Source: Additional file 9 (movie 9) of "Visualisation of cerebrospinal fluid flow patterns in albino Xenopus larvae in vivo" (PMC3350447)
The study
The authors inject tiny polystyrene beads into the brain ventricles of living, anaesthetised albino Xenopus laevis larvae, whose skin and brain are nearly transparent, and film the beads to follow how cerebrospinal fluid (CSF) moves in each ventricle.

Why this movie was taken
It is one of a set covering the different ventricles and depths. It shows the lower (ventral) region of the fourth ventricle of a stage 48 larva, seen from the dorsal side through the intact brain; a companion movie covers the upper region. The larva is an untreated albino. BSA-coated beads act as passive tracers of the fluid; the paper mainly used white beads of 3.1 µm and blue beads of 5.8 µm, but does not say which were used here. Single transmitted-light view, no fluorescence. Anterior is probably at the top, though this is not stated for this movie. The matching figure panel covers 2.6 s of recording, which would mean about 15 frames per second for 39 frames. No clock or scale bar is visible in the frames.

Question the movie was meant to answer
Do beads in the lower region of the fourth ventricle move in any consistent pattern, and if so, in which directions?

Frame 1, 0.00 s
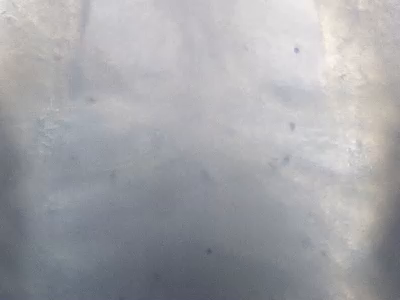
The fourth ventricle, the fluid-filled cavity of the hindbrain, holds CSF against its neural floor and side walls, beneath a thin roof that carries the choroid plexus. In vertebrates generally, the choroid plexus secretes CSF, which leads to slow bulk flow through the ventricles. Ependymal cells lining the walls can beat motile cilia and drive faster, directed currents close to their surface, while heartbeat and body movement push the fluid back and forth. Anaesthesia should suppress much of the swimming contribution here. Because the albino larva lacks most dark pigment, light passes through its skin and brain, and inert, BSA-coated beads can report what the CSF is doing near the ventricle's floor. Steady one-way drift would suggest ciliary or bulk flow, synchronous reversals a cardiac pulse, and random jitter little flow at all.

At this moment the lower ventricle appears as a broad, translucent space between textured tissue on both sides, probably the hindbrain walls. A few scattered dark specks, several of them toward one lateral wall, are likely beads suspended in the CSF; some look crisp and others blurred, so they probably lie at different depths. A single frame cannot show which are drifting and which are stuck to tissue, so flow direction is still open.

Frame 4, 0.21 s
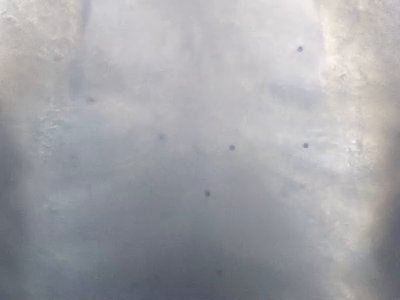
The CSF in this lower region is already flowing in one direction. Several beads near the midline and toward one lateral wall travel the same way, probably posteriorly, in every step, while a speck near the opposite wall and the surrounding tissue stay put, so whole-body movement cannot explain it. The near-midline beads run almost straight back, whereas those nearer the wall also veer laterally. Beads of a few micrometres would diffuse well under one diameter in 0.2 s, yet these cover several, so the fluid is carrying them.

The flow is uneven: the bead farthest forward only creeps toward the wall. Ependymal cilia beating along the floor probably help drive the current, but no cilia are resolved, and a longer record must exclude one phase of a cardiac pulse. The faster beads all take a longer last step, which could be a pulse or uneven frame timing. Some beads sharpen or fade, suggesting they also change depth.

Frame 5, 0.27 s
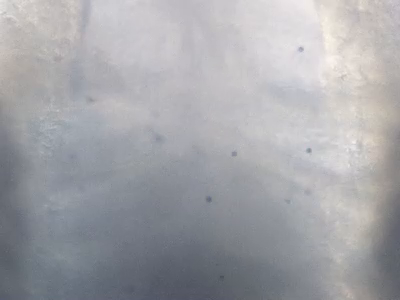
The CSF keeps flowing posteriorly through the middle of the lower ventricle, and now also appears to spread sideways. Four crisp beads, from near the midline to one lateral wall, each move back about one bead diameter with a slight lateral tilt. A blurred bead across the midline instead drifts toward the opposite wall with almost no posterior movement. "One direction" in the earlier note was therefore too simple, though one faint bead over one step is thin evidence for a fan-shaped flow.

For beads of 3–6 µm, this is roughly 40–90 µm/s, far beyond diffusion. The most anterior bead again barely moves, so it probably sits in slower fluid, perhaps at another depth or close to tissue. Such local differences fit cilia-driven currents better than a uniform pulse, but with so little time recorded a cardiac contribution remains possible. A faint bead newly visible near the lateral wall probably entered focus, hinting at vertical movement.

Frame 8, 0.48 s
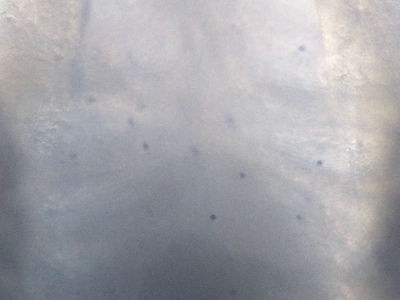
The CSF now flows in a fan, backward and outward from the midline of the lower ventricle. Beads on one side move posteriorly while tilting toward their lateral wall, and the bead across the midline sharpens into focus and heads for the opposite wall. That bead also moves posteriorly, about half as far as it moves laterally, which corrects my earlier impression of almost no backward motion. Two blurred beads ahead of it drift mainly sideways to the same wall, so the divergence no longer rests on one bead. A third, fainter and farther anterior, moves forward and outward, so the fan may not be purely posterior.

The crisp moving beads cover about 2.5–4 diameters in 0.2 s in nearly even steps, with no reversal or shared surge. This weakens the pulse reading of the earlier long step and favours steady driving, probably by ependymal cilia, although under half a second may not cover a full heartbeat.

Two faint beads emerge near the midline, so fluid may be entering this depth there, feeding the spread. The most anterior bead hardly moves, marking persistently slow fluid or attachment.

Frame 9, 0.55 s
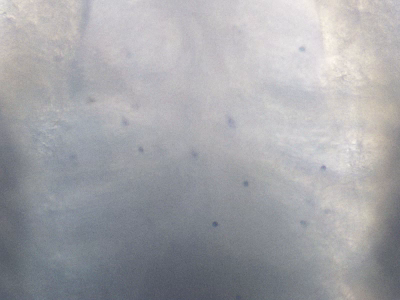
The CSF keeps its fan-shaped course, and a midline bead now marks where the two halves part. One of the faint beads that emerged there runs straight back, while those on either side tilt toward their own wall. On one side, the anterior blurred beads still go almost purely sideways and the crisp one behind them goes back and outward. This rough mirror symmetry would fit ciliated ependyma driving both halves of the floor, though the cilia themselves remain unseen.

Faster beads cover about 1–1.6 diameters in this one step, without reversal, so the current is sustained. Near the midline, speed tends to rise posteriorly, but differing bead depths could produce the same gradient.

The other newly emerged bead gains contrast while hardly moving sideways. It probably moves mainly in depth, supporting the guess that vertical flow feeds the spread. Two specks near the lateral wall stay still and are probably attached to tissue.

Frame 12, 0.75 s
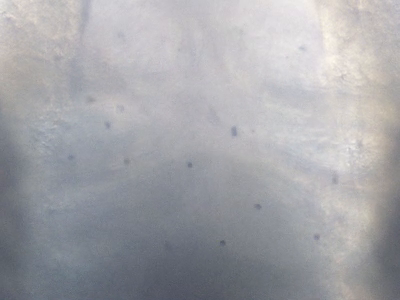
The anteriorly directed branch of CSF flow is now clear in this lower ventricle. The faint bead in the anterior part of the cavity keeps moving forward and slightly outward in every step, covering nearly four diameters, roughly as fast as the posterior beads. Behind it, on the same side, two beads go almost straight sideways and a third goes back and outward. The flow therefore looks more like a radial spread from near the midline than a purely posterior fan, though one bead carries the anterior part. Conservation of volume would be met if fluid arrives there from another depth, but a recirculating loop is also possible.

The midline bead now veers slightly toward the side with the anterior-moving bead. The newly emerged particle, elongated and perhaps a bead doublet, sharpens and speeds up posteriorly, correcting my reading of mainly vertical movement.

Posterior beads keep nearly even steps without reversal, which still favours cilia over a dominant pulse. Near the lateral wall, beads blur or vanish, perhaps carried out of focus as fluid turns in depth.

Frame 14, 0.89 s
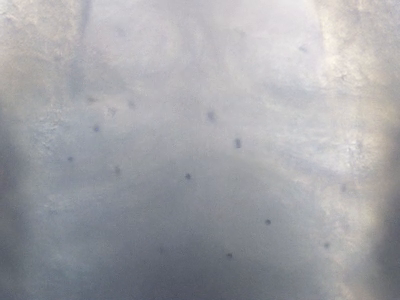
CSF keeps spreading away from the midline, and fluid probably continues to well up or sink there. A blurred bead appears just anterior to the doublet and gains contrast while barely moving sideways or back, so it is mainly changing depth. The doublet did the same before being swept posteriorly, so two particles now suggest that vertical flow feeds this plane, although I cannot tell whether they rise or sink.

The anterior branch gains one bead and slows as it goes forward. A newly visible bead moves laterally and slightly forward, while the bead that carried the branch earlier advances about one diameter, roughly half its previous speed. It keeps its contrast, so it has probably entered slower fluid toward the front of the cavity rather than left this depth.

Beads behind the source keep their outward, posterior courses. The fastest covers about 3.5 diameters in 0.14 s in similar steps without reversal, consistent with continuous, probably ciliary, driving. A bead close to one lateral wall barely moves, as expected for near-stagnant fluid or attachment.

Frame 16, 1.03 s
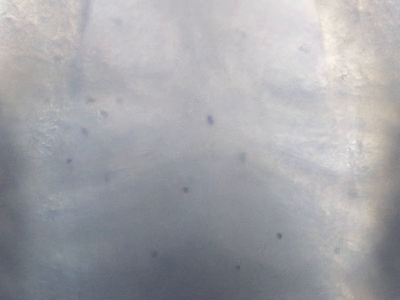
The CSF still spreads away from the midline in this lower region, and the elongated particle now appears to cross the imaged depth while being swept back. It loses focus as it runs posteriorly and slightly outward. The particle anterior to it sharpens and starts moving straight back, mostly in the second step, much as its predecessor did. That repeat strengthens the case for vertical flow feeding the spread, though its direction is still unknown.

The anterior branch holds its slower pace: its faint leading bead moves forward by about 1.5 diameters, and another behind it goes outward and slightly forward. Beads farther back diverge on both sides, the fastest covering about 3.5 diameters in 0.14 s. With a second recorded and no shared reversal, oscillation cannot dominate, though a weaker cardiac component could remain; ependymal cilia are the likely driver.

Several outward-moving beads fade toward the lateral walls, so fluid probably turns in depth there. One bead near the wall still barely creeps.

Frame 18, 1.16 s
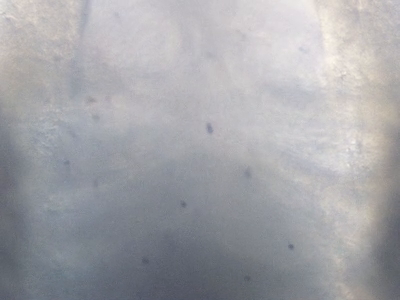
The CSF spread is still being fed near the midline, with fluid picking up speed as it leaves that slow zone. The crisp elongated particle there, perhaps another bead doublet, runs almost straight back about 1.5 diameters, slightly farther in the second step, while the blurred one it follows covers nearly three in even steps. This fits fluid turning from vertical into horizontal flow, then accelerating outward. The leading particle does not fade further, so it has probably levelled off rather than crossed this depth, as I suggested earlier.

A faint bead becomes visible on the midline well anterior to these, with at most a slight forward drift. Another anterior bead, off to one side, moves forward about one diameter, so anterior flow persists but is slower.

Posterior beads still diverge toward both walls without reversal, favouring steady, probably ciliary, driving. On one side, beads ahead of them travel mostly laterally and two fade on approaching the wall, again suggesting a turn in depth.

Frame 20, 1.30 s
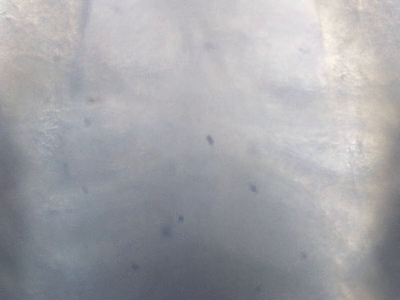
CSF keeps parting fore and aft from near the midline, and the forward stream is now clearer. The faint anterior midline bead moves forward in both steps, about 1.5 diameters in all, while the elongated particle behind the slow zone runs straight back about two. It is moving faster than before, which supports the idea that fluid accelerates as it leaves that zone. The particle ahead of it sharpens while covering about three diameters, so it has shifted back in depth or rotated, not simply levelled off as I suggested.

A blurred bead newly visible in the posterior half barely moves, edging outward and perhaps forward, while the crisp bead beside it goes back more than 2.5 diameters. It therefore probably lies at another depth in slower fluid. A weak return flow is possible, but one bead cannot establish a loop.

Other posterior beads still diverge toward both walls without reversal, and two fade, consistent with fluid turning in depth. This favours sustained, probably ciliary, driving.

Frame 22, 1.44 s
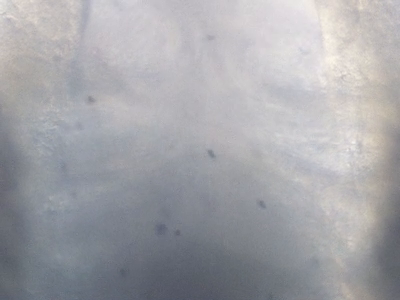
CSF keeps parting fore and aft from near the midline, and its posterior streams now bend toward the walls. The elongated particle there runs back about 2.5 bead diameters, while the anterior midline bead moves forward about 1.5 in even steps. Farther back, several beads on both sides travel about twice as far sideways as posteriorly. The two halves therefore turn outward in rough mirror symmetry, and one bead fades near its wall, again suggesting a turn in depth.

The blurred posterior bead now goes outward and slightly forward in both steps, as its crisp neighbour goes back more than 2.5 diameters. This strengthens the case for opposed flow at another depth. A recirculating cell driven by ependymal cilia would produce such shear, but it still rests on one bead. Near one lateral wall, a bead sharpens in place, so it probably moves vertically in otherwise slow fluid. No shared reversal appears.

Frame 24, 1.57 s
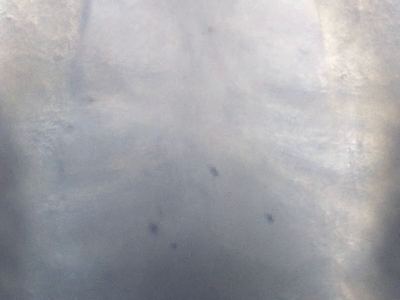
CSF keeps leaving the slow midline zone in both directions, speeding up posteriorly. The elongated particle travels back about three bead diameters, farther than in the previous interval. Two crisp beads flanking the midline farther back also go mainly posteriorly while tilting toward their own walls, so the strong outward bend I described does not apply to the whole posterior stream. One bead farther out does turn mostly sideways, then fades. Forward, the anterior midline bead keeps its even pace, advancing about 1.5 diameters.

The blurred posterior bead now tightens and moves almost purely outward, but a second, fainter bead just anterior to it goes outward and slightly forward, as the first did while still blurred. Such beads probably change depth within sheared fluid, where speed and direction differ between layers; a shift of the blurred image itself remains possible.

The bead near one lateral wall that had sharpened in place fades with little net displacement, consistent with moving vertically through the focal plane in slow fluid. The lack of shared reversal still favours sustained driving, probably by ependymal cilia.

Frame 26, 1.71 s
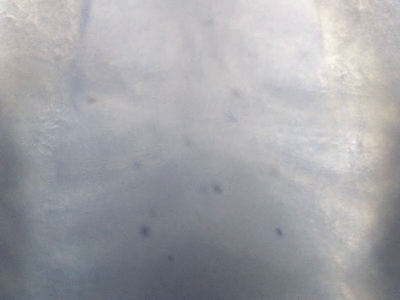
CSF continues to spread from the midline region, and a fresh group of beads is now entering the imaged depth around the slow zone. At least four faint beads gain contrast there, one near the midline and others to either side, with little or no movement. One of those to the side slides outward and slightly back. Their appearance across the zone fits broad vertical inflow rather than a narrow jet, but a small focus shift could also reveal several beads at once.

The elongated particle moves straight back more than three diameters in even steps, so its acceleration has levelled off. Crisp posterior beads keep moving back, with one veering outward, while the anterior midline bead advances nearly 1.5 diameters.

The blurred posterior bead now moves outward and slightly backward, and the faint one just anterior to it goes purely sideways. Both have lost their brief forward motion while sharpening, so neither is held in a return stream; depth-dependent shear fits better. Without shared reversal, sustained, probably ciliary, driving remains likeliest.

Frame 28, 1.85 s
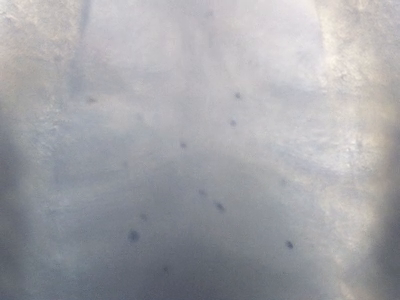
Fluid is probably still entering this depth across a broad zone around the midline, then turning into the outward CSF streams. Three of the newly arrived beads there sharpen further, while shifting by no more than about a diameter. One slips toward its nearer wall and slightly back, another moves backward mainly in the second step, and the third barely moves. A fourth, closer to the elongated particle, also gains contrast almost in place. Other beads fade over the same interval and the surrounding tissue keeps its texture, which makes the focus shift I raised earlier less likely than true vertical movement.

Downstream, the elongated particle runs back more than three diameters in even steps, and posterior beads on both sides diverge. The anterior midline bead still goes forward by about 1.5 diameters, its steady pace unchanged, and nears the front edge of the field. The faint bead I described as purely sideways now also drifts slightly back, so its layer is not strictly lateral. The absence of reversal still favours sustained driving, probably by ependymal cilia.

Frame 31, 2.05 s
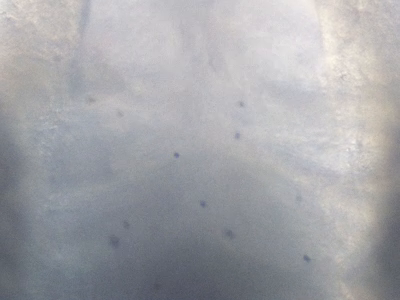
The CSF is now drawing the recently arrived beads out of the slow midline zone into the outward streams, as expected where vertical inflow turns horizontal. After barely shifting before, three of them move back about 1.5–2.5 diameters. Two tilt slightly toward one wall and the third toward the other, and their steps lengthen. The bead near the elongated particle sharpens and runs straight back about two diameters. This repeats the earlier doublet's behaviour and strengthens the case for broad inflow.

The elongated particle, farther downstream, covers over five diameters while blurring, but its steps shorten slightly, so acceleration seems confined to the source region. Posterior beads on both sides keep diverging.

The forward stream carries its midline bead out through the front edge of the field at an unchanged pace, so its loss does not mean the flow has weakened. Along the same stretch of midline, a very faint bead now runs backward more than three diameters. Either the fore–aft divide has moved or, more likely, fluid at another depth flows the opposite way. Elsewhere there is no shared reversal, which suits local, probably ciliary, driving better than a uniform cardiac pulse.

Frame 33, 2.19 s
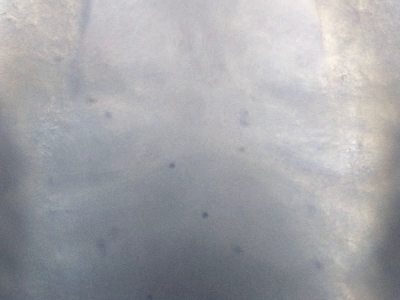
CSF continues to fan out from the midline, and now it seems to leave the imaged depth along both flanks. Two posterior beads on each side travel outward and somewhat back, by 2–3 diameters, and all four fade together. The two beads nearest the midline stay crisp as they run back about two diameters in fairly even steps, parting slightly toward opposite sides. A focus shift would probably have blurred those as well, so this supports a turn in depth near the walls, although beads there may simply lie at another level.

Supply to the slow zone also continues: a faint bead gains contrast just behind one of the recent arrivals, which catches up with it. Another arrival moves back and already fades, so some fluid probably passes through this layer rather than levelling off in it.

In the anterior midline the only clear tracers are now faint and run backward, two or more of them by about two diameters, through the region the forward bead had crossed. With no tracer left in the forward stream, its strength cannot be judged. The flanks show no reversal, consistent with sustained, probably ciliary, driving.

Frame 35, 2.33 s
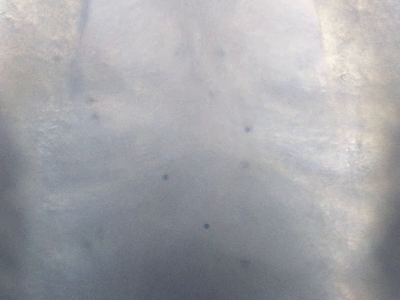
Opposed CSF streams now pass each other at the anterior midline. A newly visible faint bead goes forward by about one diameter over the last step, while the faint bead that has been running backward continues behind it by slightly more. The backward bead came from farther forward and crossed the spot where the forward one appeared, so the two did not part from a common source. They probably lie at different depths, as shear between layers would allow, although both are faint.

The pair in the slow zone resolves into one crisp bead moving back and slightly outward, so it may have been overlapping images of a single bead, or its partner may have left focus. The bead just posterior to it covers almost three diameters while blurring, again suggesting passage through this layer.

On one flank, outward beads move almost purely sideways in even steps; on the other they fade from view near the wall. The crisp midline beads keep running back about two diameters without reversal, favouring sustained, probably ependymal, ciliary driving.

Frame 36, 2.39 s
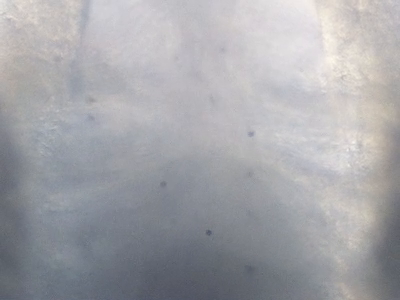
The forward CSF stream at the anterior midline persists, its faint tracer advancing just under one bead diameter with hardly any sideways motion. The backward-moving bead behind it runs on by about one diameter toward the slow zone, at the even pace it had farther forward. That constancy fits a separate layer of fluid better than acceleration away from a dividing point, though both beads are faint.

Downstream, the crisp beads tilt toward opposite walls as they run back about one diameter. On one flank, the blurred bead covers nearly two diameters while the sharper bead ahead of it covers just over one. Fluid could be accelerating as it leaves the source, but the difference in focus makes a faster neighbouring layer equally plausible.

Two faint beads far back near the opposite wall fade almost completely, consistent with a turn in depth there, while specks closer to the tissue stay still and are probably attached. Nothing on the flanks reverses, so sustained driving, probably by ependymal cilia, still fits best.

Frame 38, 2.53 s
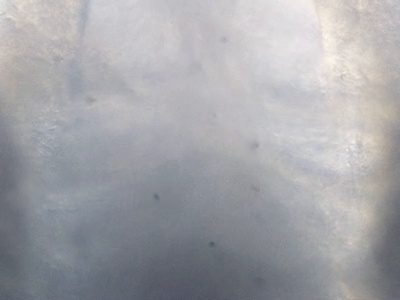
CSF keeps streaming forward along the anterior midline and outward behind it. The forward tracer advances nearly two bead diameters in even steps with hardly any sideways motion. The faint bead going the other way runs back about three diameters at its earlier pace and enters the slow midline zone without sharpening, so it still appears to belong to another layer. A second faint bead to one side of the midline also drifts back and outward there, while a third edges forward, so the anterior region is not a single clean source.

Farther back, beads on both flanks still move posteriorly and outward by about 2–3 diameters, while the one nearest the midline goes mainly back. One bead near a lateral wall slides outward and fades from view while the attached speck beside it stays put, again suggesting a turn in depth.

After 2.5 s without shared reversal, the lower ventricle shows a consistent diverging pattern. Sustained driving by ependymal cilia remains the likeliest cause, although neither the cilia nor the vertical return is seen directly.

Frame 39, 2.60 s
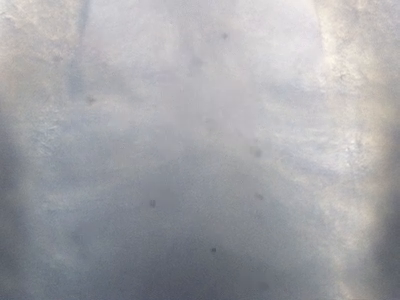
CSF is still moving forward along the anterior midline and spreading backward behind it as the recording ends. The forward tracer advances by just under one bead diameter, while five beads farther back move posteriorly by about 1–1.5 diameters. Those on either side tilt toward opposite walls, and two specks near one lateral wall stay put, which rules out whole-brain movement. The faint backward-moving bead is now only a smear slightly farther back, so its course is uncertain. Several beads soften together, but fine detail is also lost between them, so I would not read this as a change in depth.

Over 2.6 s, beads in the lower ventricle therefore follow a consistent pattern: mainly posterior and outward, with a slower forward branch and no shared reversal. That suits continuous driving, probably by ependymal cilia, better than cardiac oscillation. In Xenopus tropicalis tadpoles, removing the heart left CSF flow unchanged (PMC7731788). Volume conservation requires fluid to be resupplied from another depth near the midline. In the companion recording of the upper region, many beads run inward toward the midline and forward, so the supply most likely sinks from above, though sinking itself is not seen.

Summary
CSF in the lower fourth ventricle fans out from a slow zone near the midline, carrying inert beads with it. Posterior transport is evident by 0.21 s, and by 0.48–0.55 s beads on either side tilt toward opposite walls while a midline bead runs nearly straight back. A slower forward branch is carried by a bead on one side from about 0.34 s. Midline beads carry it from about 1.03 s until one leaves the front of the field near 2.05 s, and again from about 2.2 s. The gap reflects a lost tracer, not a proven lull. From 1.85 s a very faint bead runs backward through the same midline stretch, so the anterior flow is probably layered.

Fluid leaving this plane must be replaced. Beads sharpen almost in place near the midline (0.75–0.89 s, 1.71–1.85 s), then are swept posteriorly (by 2.05 s), while others fade toward the walls. This suggests vertical inflow centrally and a turn in depth laterally. Beads typically cover 1–1.5 diameters per frame, roughly 50–100 µm/s for 3–6 µm beads at 15 frames per second, far beyond diffusion. Ependymal cilia probably sustain the current: no shared reversal occurs in 2.6 s, and in Xenopus tropicalis tadpoles heart removal leaves CSF flow unchanged (PMC7731788). The cilia are not seen.

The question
Yes: beads in the lower region move in a consistent pattern. Most travel posteriorly and outward, diverging toward both lateral walls in rough mirror symmetry, though one flank runs more sideways and the other more posteriorly. A few go forward in the anterior region. The fan is clearest at 0.48–0.55 s, 2.05 s and 2.19 s; the forward branch at 0.75 s, 1.30–1.85 s and 2.53 s. Stationary specks and tissue rule out whole-brain movement.

The movie answers the question clearly for the main in-plane directions, but only partly for the whole circulation. The anterior region rests on few, often faint beads that move both ways, vertical flow is inferred from focus, and "posterior" assumes anterior is at the top.

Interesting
First, beads repeatedly come into focus near the midline before being carried away. In the companion movie of the upper region, many beads instead run inward to the midline and forward. Together these suggest an overturning cell, with fluid sinking centrally and rising near the walls. I am moderately confident, but sinking is not seen. Fast focal stacks or light-sheet tracking of fluorescent beads would test it.

Second, the driver may sit above rather than below. At stage 46 in Xenopus tropicalis the fourth-ventricle roof carries polarised multiciliated cells, while floor and side walls carry single cilia (PMC7731788), so the lower fan could be partly the return limb of a roof-driven flow. This is a guess. Mapping ciliary polarity, then blocking roof or floor cilia locally, would separate these.

Third, beads in different focus travel in different directions. Two blurred beads on one flank (1.30–1.57 s) first edge outward and forward, then turn back as they sharpen, and forward and backward beads pass each other at the anterior midline (2.1–2.3 s). This suggests shear between layers, with moderate confidence, although defocus could shift a blurred image. Velocity profiles by depth, before and after heart arrest, would test it and expose any weak cardiac component.

